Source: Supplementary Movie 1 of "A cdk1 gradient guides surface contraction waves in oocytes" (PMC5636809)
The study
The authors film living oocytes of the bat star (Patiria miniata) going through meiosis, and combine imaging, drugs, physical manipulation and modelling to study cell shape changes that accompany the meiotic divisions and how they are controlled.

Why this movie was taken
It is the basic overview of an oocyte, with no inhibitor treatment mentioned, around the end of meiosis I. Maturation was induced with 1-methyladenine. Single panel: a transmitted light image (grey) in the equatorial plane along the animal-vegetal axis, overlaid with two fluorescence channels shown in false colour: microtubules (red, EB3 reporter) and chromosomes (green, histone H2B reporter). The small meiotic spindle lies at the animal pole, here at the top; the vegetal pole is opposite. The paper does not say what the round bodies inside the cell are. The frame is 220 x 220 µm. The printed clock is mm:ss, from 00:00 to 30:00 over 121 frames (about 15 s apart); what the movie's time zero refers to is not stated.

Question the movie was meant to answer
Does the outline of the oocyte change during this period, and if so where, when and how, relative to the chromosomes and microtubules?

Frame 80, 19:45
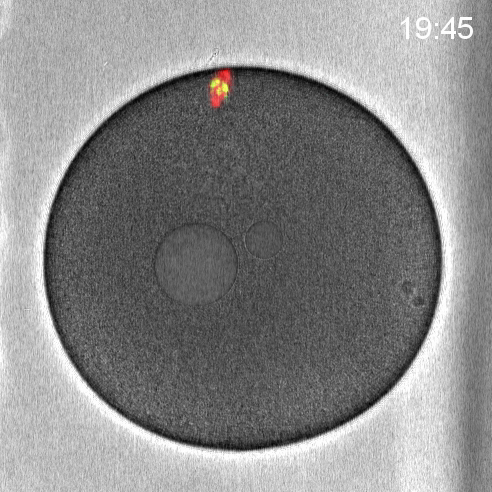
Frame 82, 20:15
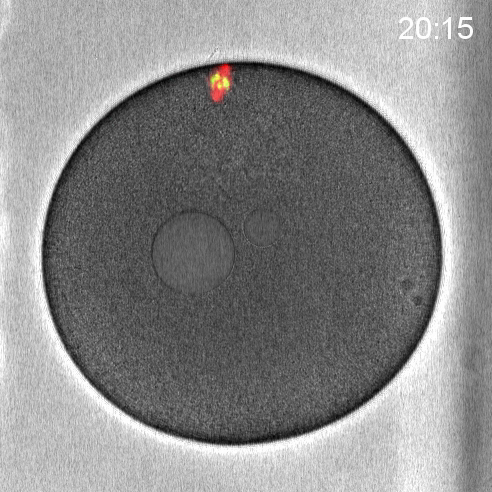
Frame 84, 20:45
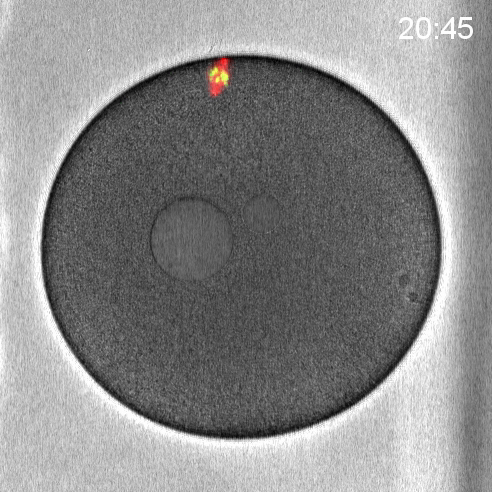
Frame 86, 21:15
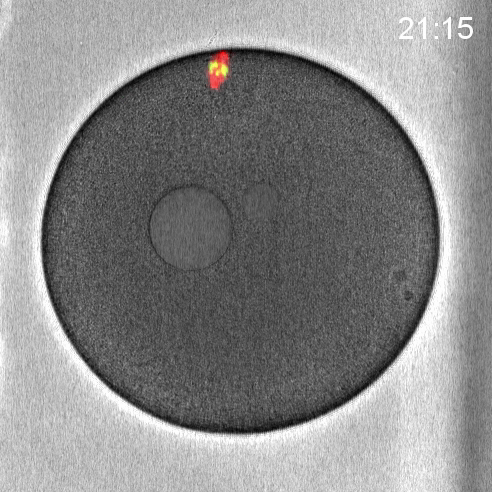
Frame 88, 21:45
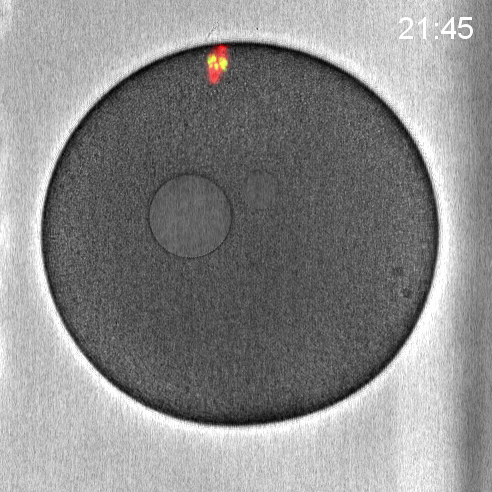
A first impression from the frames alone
The vegetal cortex behaves as if exiting M phase while the spindle is still aligning its chromosomes. Frames: vegetal contraction starts at about 17:45–18:00, but the H2B-marked chromosomes tighten into their best plate only near 23:45 and two rows are clear only at 26:45, a lag of about nine minutes. Established: contraction of this kind is associated with falling Cdk1 activity and Rho activation. Inference: if that holds here, one cytoplasm contains two cell-cycle states for many minutes, and M-phase exit starts far from the spindle before alignment is finished. This asks whether a spindle checkpoint acts only locally, or whether the early contraction needs no anaphase signal.

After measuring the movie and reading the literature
Egg cell starts squeezing before chromosomes separate
In one starfish egg cell, the side far from the chromosomes begins to flatten about eight minutes before the chromosomes separate and before they form their tightest line, which fits the source paper's finding that the cell-cycle brake lifts first at the far end.

What is missing comes first: only one oocyte (1 of 1) has labelled chromosomes, and no movie reports Cdk1 activity, separase or the spindle checkpoint. The order of events can be checked; its cause in this cell cannot.

At the end of meiosis I a starfish oocyte squeezes itself with a contraction that starts opposite the spindle and sweeps towards it. In this oocyte the height leaves its baseline at 17:45 and vegetal curvature at 18:15, both beyond four times the noise, while width grows. The chromosomes form a loose group set obliquely to the spindle; they make their narrowest, squarest plate at 23:00-23:45, start to widen at about 25:30-25:45, and show two rows at 26:45. The lag is about 8 minutes to first widening and 9 to two rows. Two measurements weaken the claim. The late narrow plate holds at three of three thresholds, but gradual tightening from 18:00 at only one. And the authors appear to put the start of the wave near 22:15 on this clock, from which the lag is about 3.5 minutes.

Four of four other movies, one oocyte each, show the vegetal side changing first. Rho rises there 7 minutes before it rises near the animal pole, myosin 8, and Rho under Rok inhibition about 8. In two of two uninhibited movies flattening is within a minute of these rises, but detected slightly before them. In the cyclinB movie the vegetal cytoplasm has lost most of its signal by 50:15 while the animal side and spindle are bright. Against us, the distinct shape change there comes only from about 54, when the spindle signal is already falling.

The likely cause is the source paper's own mechanism: a cyclinB gradient from the nucleus, so that the vegetal side falls below the Rho-blocking level first. Fig 3 shows about 8 minutes between poles, and the text says cell-cycle states vary in space. Removing microtubules leaves the wave's strength and pattern intact; a shift in its absolute time is not shown.

What remains beyond the paper, in the parts read, is the comparison with alignment in one oocyte. Cyclin B loss before alignment is known in mouse oocytes (PMC6416240), so this is a spatial case of a known kind. Whether a checkpoint acts locally is untested; a gradient alone suffices. A useful test is chromosomes with a Cdk1 activity sensor in one oocyte, in three dimensions, with and without nocodazole, timed from nuclear envelope breakdown.

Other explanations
1. A locally acting spindle checkpoint holds cyclinB near unaligned chromosomes. About 5%, untested. For: spindle cyclinB is lost last (1 of 1). Against: the starting gradient, diffusion and degradation reproduce the pattern in the paper's model; without microtubules the wave keeps strength and pattern, though its figure does not show time from nuclear breakdown, so a delay is not excluded.
2. Early flattening (17:45-22:15) is passive settling or chamber contact, separate from the wave. About 15%. For: the cell centre drifts at the same time, the early phase flickers, the paper's wave zero is later, and Movie 5 has no clear early flattening. Against: in 2 of 2 uninhibited movies vegetal flattening (43:45, 42:00) is within about 1 min of the vegetal myosin or Rho rise (44:30, 43:00); with Rok inhibited Rho rises at 46:30 with flattening only at 50:00 and little shape change.
3. Chromosome tightening is mainly spindle rotation or focus. About 25%. For: out-of-plane tilt is unmeasured and gradual narrowing appears at 1 of 3 thresholds. Against: the narrow SD is independent of in-plane rotation, its minimum is at the same time at 3 of 3 thresholds, and the plate becomes square to the spindle.
4. Anaphase begins near 18:00. Under 3%: no axial widening until 25:30.

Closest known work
Nearest: PMC5636809 (source, opened): same oocyte, same gradient and order, and spatially varying cell-cycle state stated. Left as new: only the timing against chromosome alignment, in 1 oocyte.
PMC6416240 (opened passages): mouse oocytes begin cyclin B1 destruction before alignment is complete. Same: M-phase cyclin loss before alignment. Differs: hours not minutes, no spatial gradient or cortical wave; the early loss there is of cyclin not bound to CDK1, a caution for cyclinB-EGFP here.
PMC6264906 (opened passages): shape and flow in starfish oocytes as the wave runs vegetal to animal; no chromosome timing in the passages read.
PMC3220673, PMC8280194, PMC7755385 (openings only): related background on mouse checkpoint strength, early securin loss and mitotic waves in frog extract.

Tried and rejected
Drift as cause of the outline signal: rejected by per-frame re-centring and opposite height and width changes. Spliced or repeated frames: none seen. Threshold dependence of the chromosome measure: tested at 40, 80 and 120; the late minimum survives at all three, gradual tightening at one. Curvature onset in Movie 5: too noisy (cell already deformed) and not used; no clear flattening before about 54. CyclinB units come from inverting the palette, with saturation at the animal side. Movie 4 length and animal-pole curvature are spoilt by a dim top edge and were not used. Searches for starfish checkpoint or alignment timing gave nothing closer. Not run: three-dimensional spindle tilt (single-plane display), and wave timing with delayed alignment (no such movie).

